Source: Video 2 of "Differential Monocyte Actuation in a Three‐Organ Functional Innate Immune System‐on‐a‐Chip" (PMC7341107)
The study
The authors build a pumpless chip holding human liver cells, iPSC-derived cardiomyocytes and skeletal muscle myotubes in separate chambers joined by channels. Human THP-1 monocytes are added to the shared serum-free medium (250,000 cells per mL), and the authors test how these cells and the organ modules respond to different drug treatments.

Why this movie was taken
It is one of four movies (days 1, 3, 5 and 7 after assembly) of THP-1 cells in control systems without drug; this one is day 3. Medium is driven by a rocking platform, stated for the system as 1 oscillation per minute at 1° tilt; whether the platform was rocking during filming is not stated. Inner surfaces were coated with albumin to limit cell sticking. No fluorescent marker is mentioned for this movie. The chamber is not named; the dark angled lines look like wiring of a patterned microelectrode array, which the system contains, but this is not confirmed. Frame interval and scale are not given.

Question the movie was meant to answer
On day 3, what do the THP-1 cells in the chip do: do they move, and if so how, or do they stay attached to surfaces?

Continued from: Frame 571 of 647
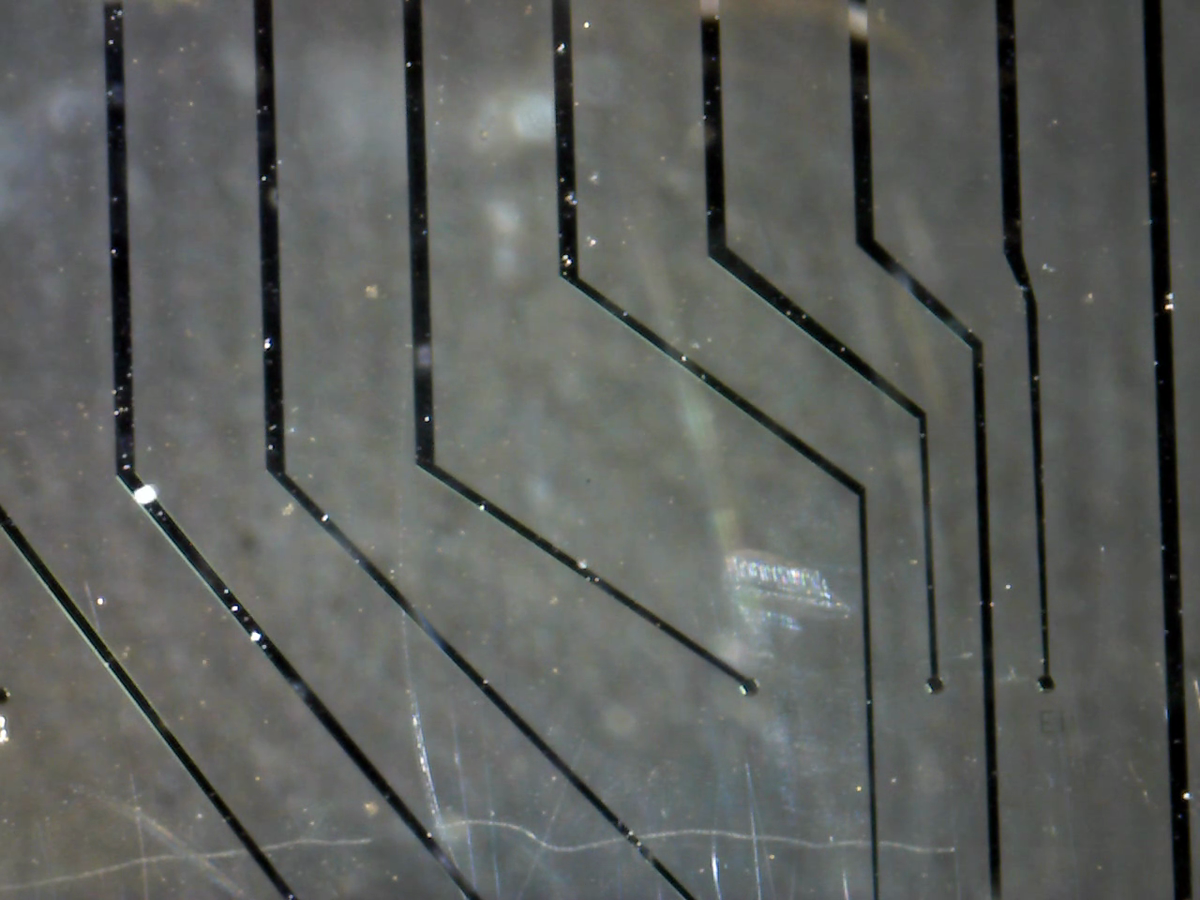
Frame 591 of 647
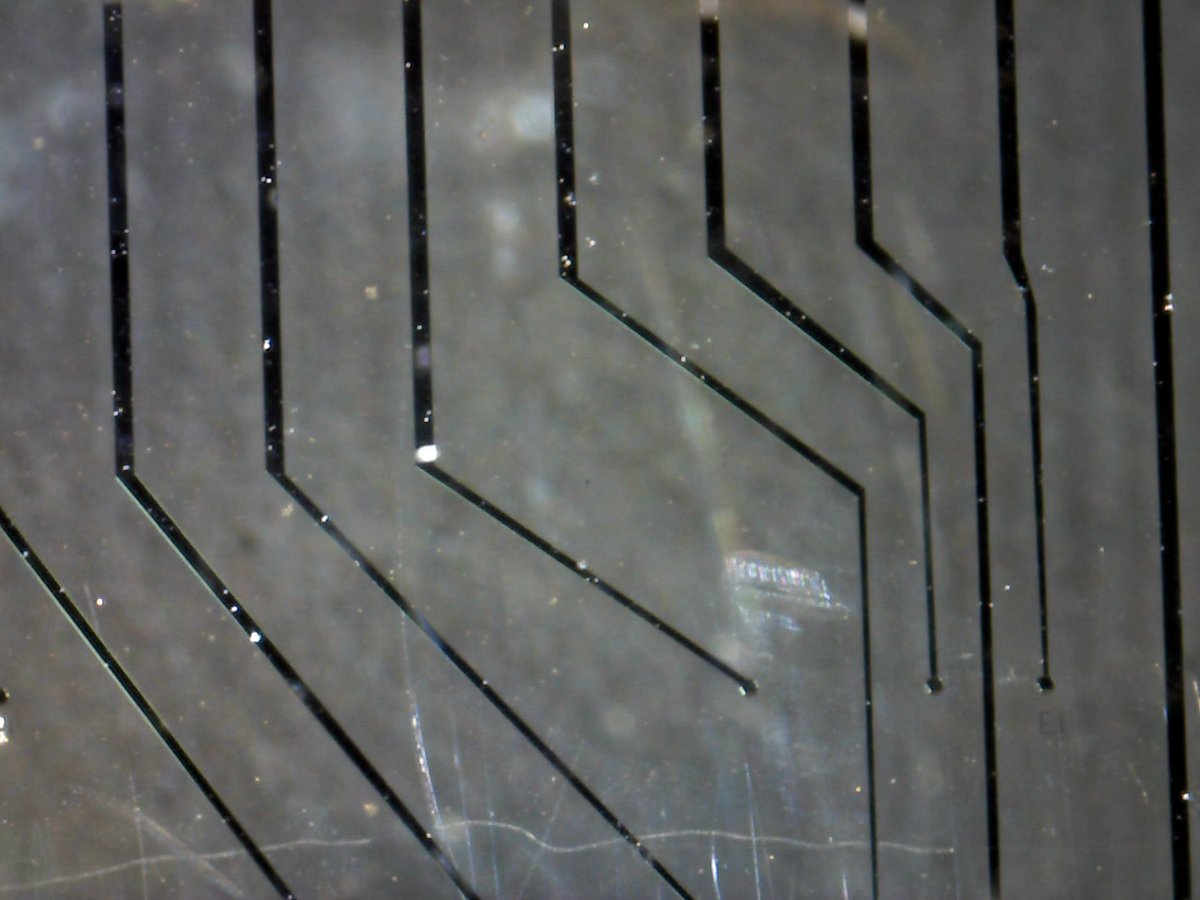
The outward flow keeps strengthening. It carries the large aggregate, probably clustered THP-1 cells, from the first track's bend past the second to the third, gradually gaining speed. The small points, probably single cells, gain speed over the same period, so the flow and not release from surface drag drives the change. The clump that had settled and lifted off leaves past the outermost track, and another enters near the upper edge.

The small body held beside the first track finally comes away, near frame 582, and is swept outward across that track. It had been stationary for well over 100 frames, through the whole turn, and let go only after the reversed flow had built up. A shear-sensitive hold, such as a light adhesive contact, would behave this way.

The aggregate passes close to the retained cluster beside the second bend, and that cluster neither captures it nor moves with it. The cluster at the fourth bend and the bright diagonal point remain in place, without visible spreading or crawling. Some bodies are therefore held far more firmly than others.

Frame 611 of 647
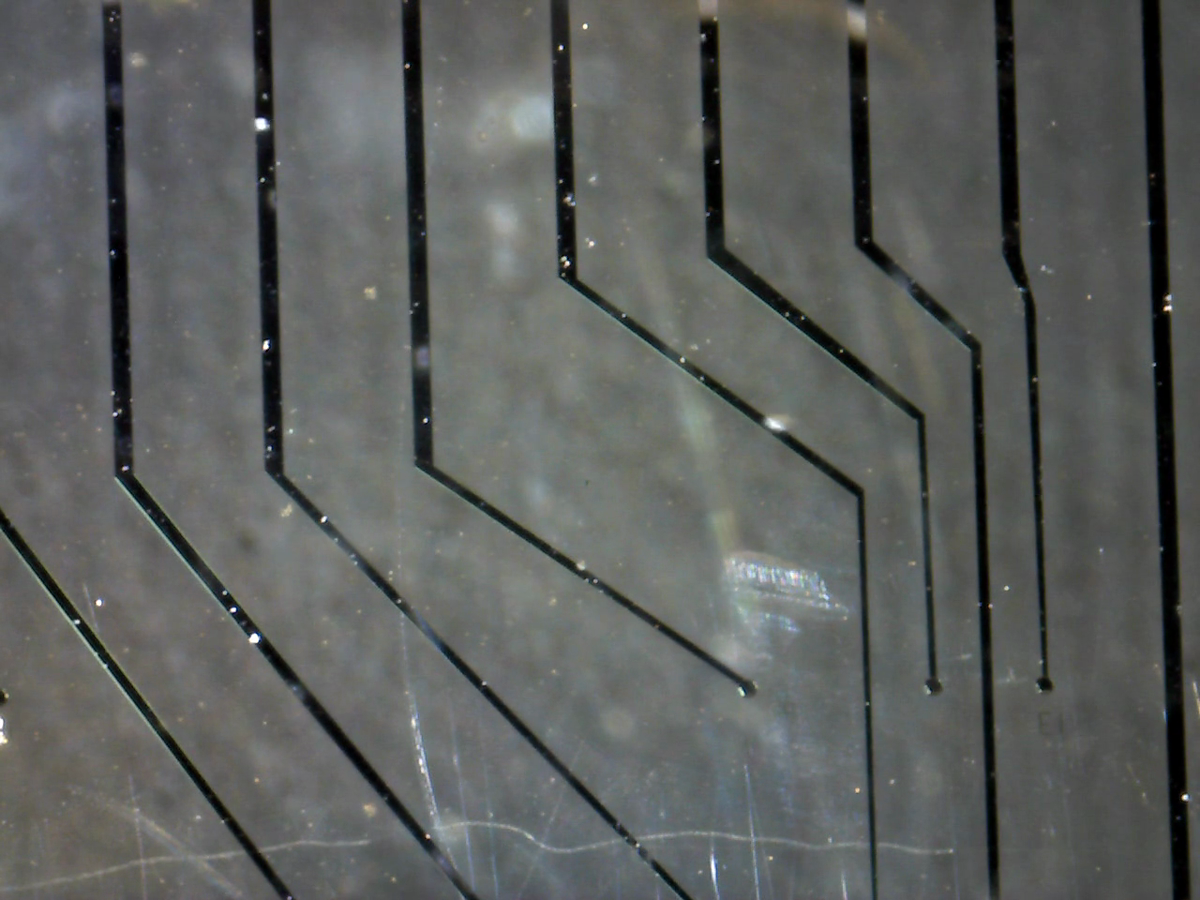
The outward flow goes on strengthening and now carries three aggregates, all probably clustered THP-1 cells. The leader moves from the third track's bend to the fourth track's diagonal, faster on average than before; its uneven steps come from repeated images. The clump that entered near the upper edge goes on to the second track. A third, closer still to that edge, enters and crosses the first track. Both also move outward, and the small points, probably single cells, quicken too, so all are being carried by one flow.

The two near the upper edge cover only about two-thirds to three-quarters of the leader's distance, consistent with a slower part of the velocity profile. They come in where two clumps left on the return flow, so the same aggregates are probably being shuttled back.

The cluster at the fourth track's bend stays fixed, and the bright diagonal point keeps its place without visible spreading or crawling. The small body that came loose beside the first track is still travelling outward.

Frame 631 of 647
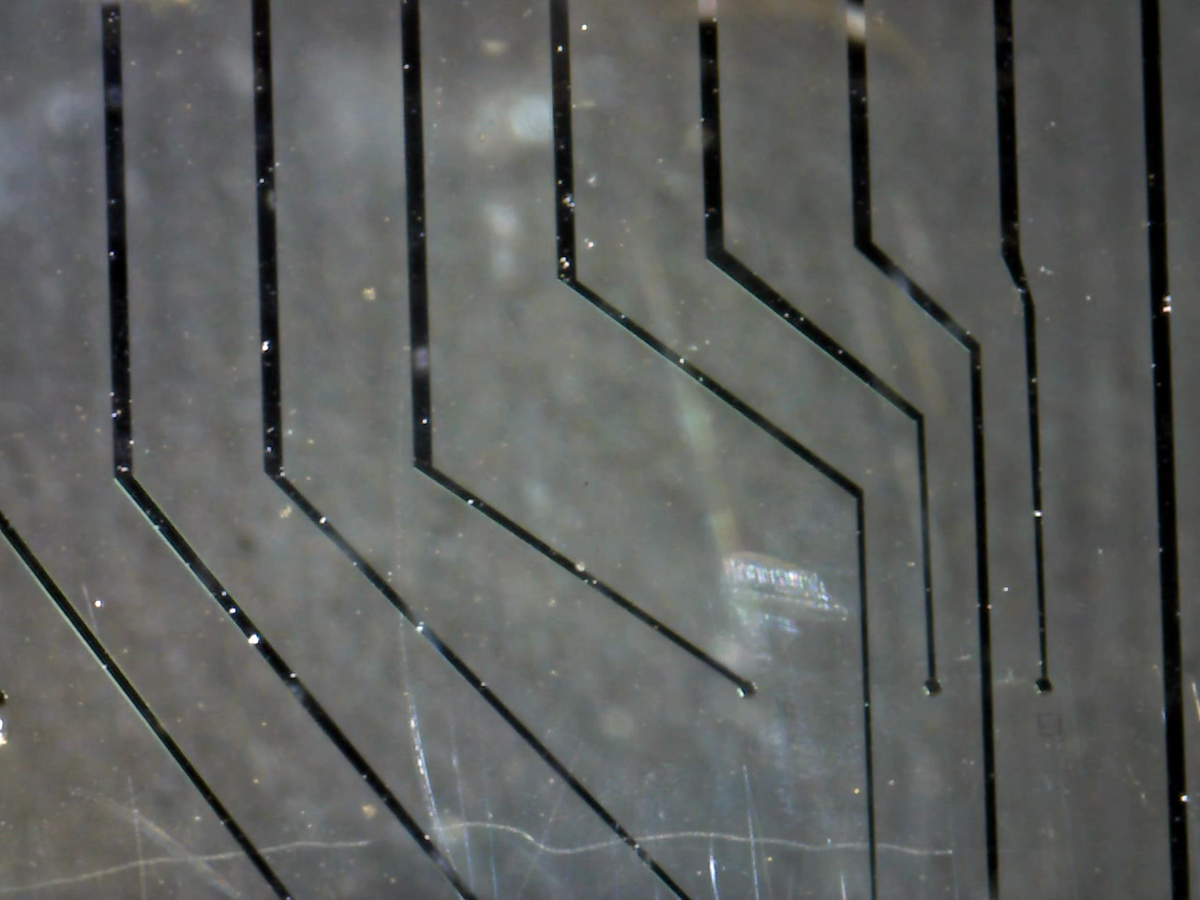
The outward medium flow is still speeding up and carries three aggregates, probably clustered THP-1 cells, in the same direction. The leader passes the fifth, sixth and seventh tracks and leaves beyond the outermost one, so it has crossed the whole field since the second turn without lodging. The body last on the second track crosses the third and nears the fourth. The clump nearest the upper edge crosses the second and third tracks behind it. Both travel more slowly than the leader, as expected in a slower part of the velocity profile, but faster than they did before. The small points, probably single cells, also quicken, so the whole chamber shares the acceleration; the leader's apparent hesitation is a repeated image.

New small points on two tracks are probably single cells in transit. The cluster at the fourth bend stays fixed, and the bright diagonal point keeps its place; if cellular, they remain retained without visible spreading or crawling.

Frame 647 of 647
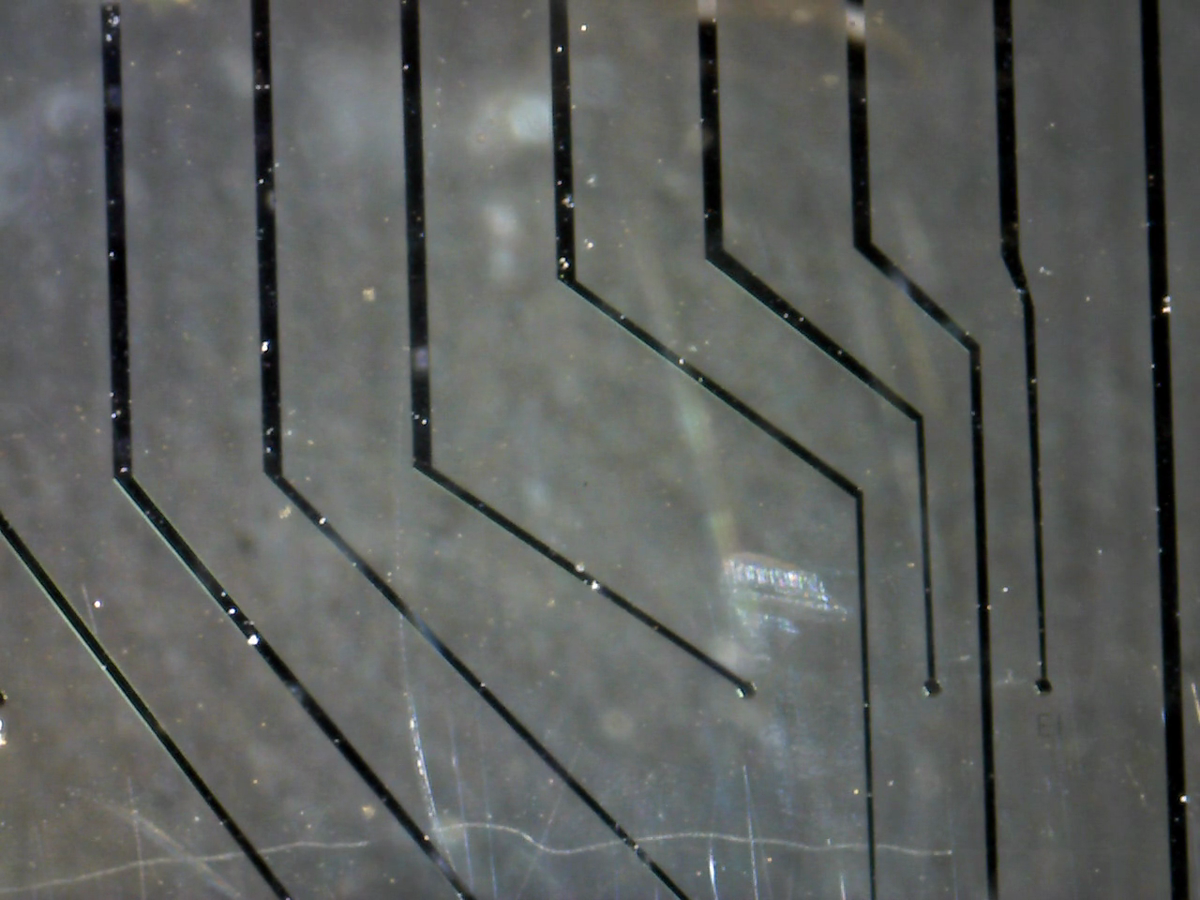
The outward medium flow is still strong as the movie ends. The two aggregates near the upper edge, probably clustered THP-1 cells, both cross the fifth track; the one closest to the edge flares there for a moment and moves on, now about as fast as the leader was. The small points, probably single cells, drift at about the pace they had at the height of the first outward phase. The cycle therefore seems to be repeating. Nothing large lodges.

The cluster at the fourth track's bend stays fixed to the end, and the bright diagonal point keeps its place, tipped outward again, without visible spreading or crawling.

Overall, the control monocytes on day 3 seem largely suspended and passively shuttled by a reversing flow. A few bodies settle near the turns and are lifted again, some only by stronger flow, so weak and reversible holding occurs. Two retained bodies lean with the flow and are probably tethered. Others never move and may be attached, settled or surface marks, so some adhesion and slow crawling cannot be excluded.

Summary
In this drug-free chip, THP-1 monocytes share the serum-free medium linking the organ modules, and that medium carries unattached cells back and forth. From frame 1 the outward flow strengthens until about 80, carrying bright bodies, probably THP-1 aggregates and single cells, then wanes, stops near 212 and turns. The return flow peaks near 360 and dies away; the second turn comes near 511. Outward flow then builds to the end, with three aggregates crossing by 611–631.

Turns about 300 frames apart fit a rocking platform; in a related multi-organ chip a rocker also drives gravity flow (PMC4738272). The whole view sways with a similar period, turning shortly before the flow does, which strongly supports rocking during filming. If the stated one oscillation per minute applied, the movie would run at about 10 frames per second, but this is not confirmed. Images are repeated in the file, so only averaged speeds count.

A few bodies stop near the turns and later lift off. No aggregate stays captured, spreads or visibly breaks up.

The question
The movie answers much of it. Bodies that are probably THP-1 cells move on day 3, and they move passively: aggregates and small points spread over the field speed up, stop and reverse together (212 and 511), and none of the tracked bodies travels against the flow. Crawling would not produce this. Aggregates cross without lodging (297–323, 557–629), consistent with the albumin coating limiting adhesion.

Holding also occurs, but part of it is weak. A small body rests beside the second bend from about 161 to 319, another beside the first track from about 465 to 581, and an aggregate settles from about 473 to 523; all leave with the next flow. Two retained bright bodies lean one way and then the other as the flow turns, as if tethered. Others, including the cluster at the fourth track's bend, stay put from 1 to 647 and could be attached cells, settled cells, debris or surface marks. Without a marker, scale or frame interval, the adherent fraction and slow crawling cannot be judged.

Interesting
1. Monocytes may travel as cohesive aggregates. Clumps stay compact across the field and move up to five times faster than small bodies, so they probably ride higher in the channel. That they are THP-1 is probable, not certain; shed organ-module tissue is possible. Label THP-1 before loading, stain for viability and CD45, focus through the depth, and block LFA-1 or ICAM-1.

2. Weak, reversible holding may be the first step of retention. Some bodies stop as flow fades and release at different strengths of reversed flow; two others sway in place. A partly adherent, perhaps macrophage-like, subset is possible, but settling by gravity could explain the short stops. Image the same area on days 1–7, raise shear stepwise, hold the flow still for varied times, and stain for CD14, CD68 and actin.

3. The same monocytes probably revisit one module. An aggregate that hovers at the field edge from about 190 to 240 comes back, and a clump leaving near 451 is matched by one entering near 557 on almost the same line. Oscillating flow might therefore limit exchange between organs and prolong exposure to local signals. Load differently labelled cells in separate chambers and measure mixing, comparing rocking with one-way flow.

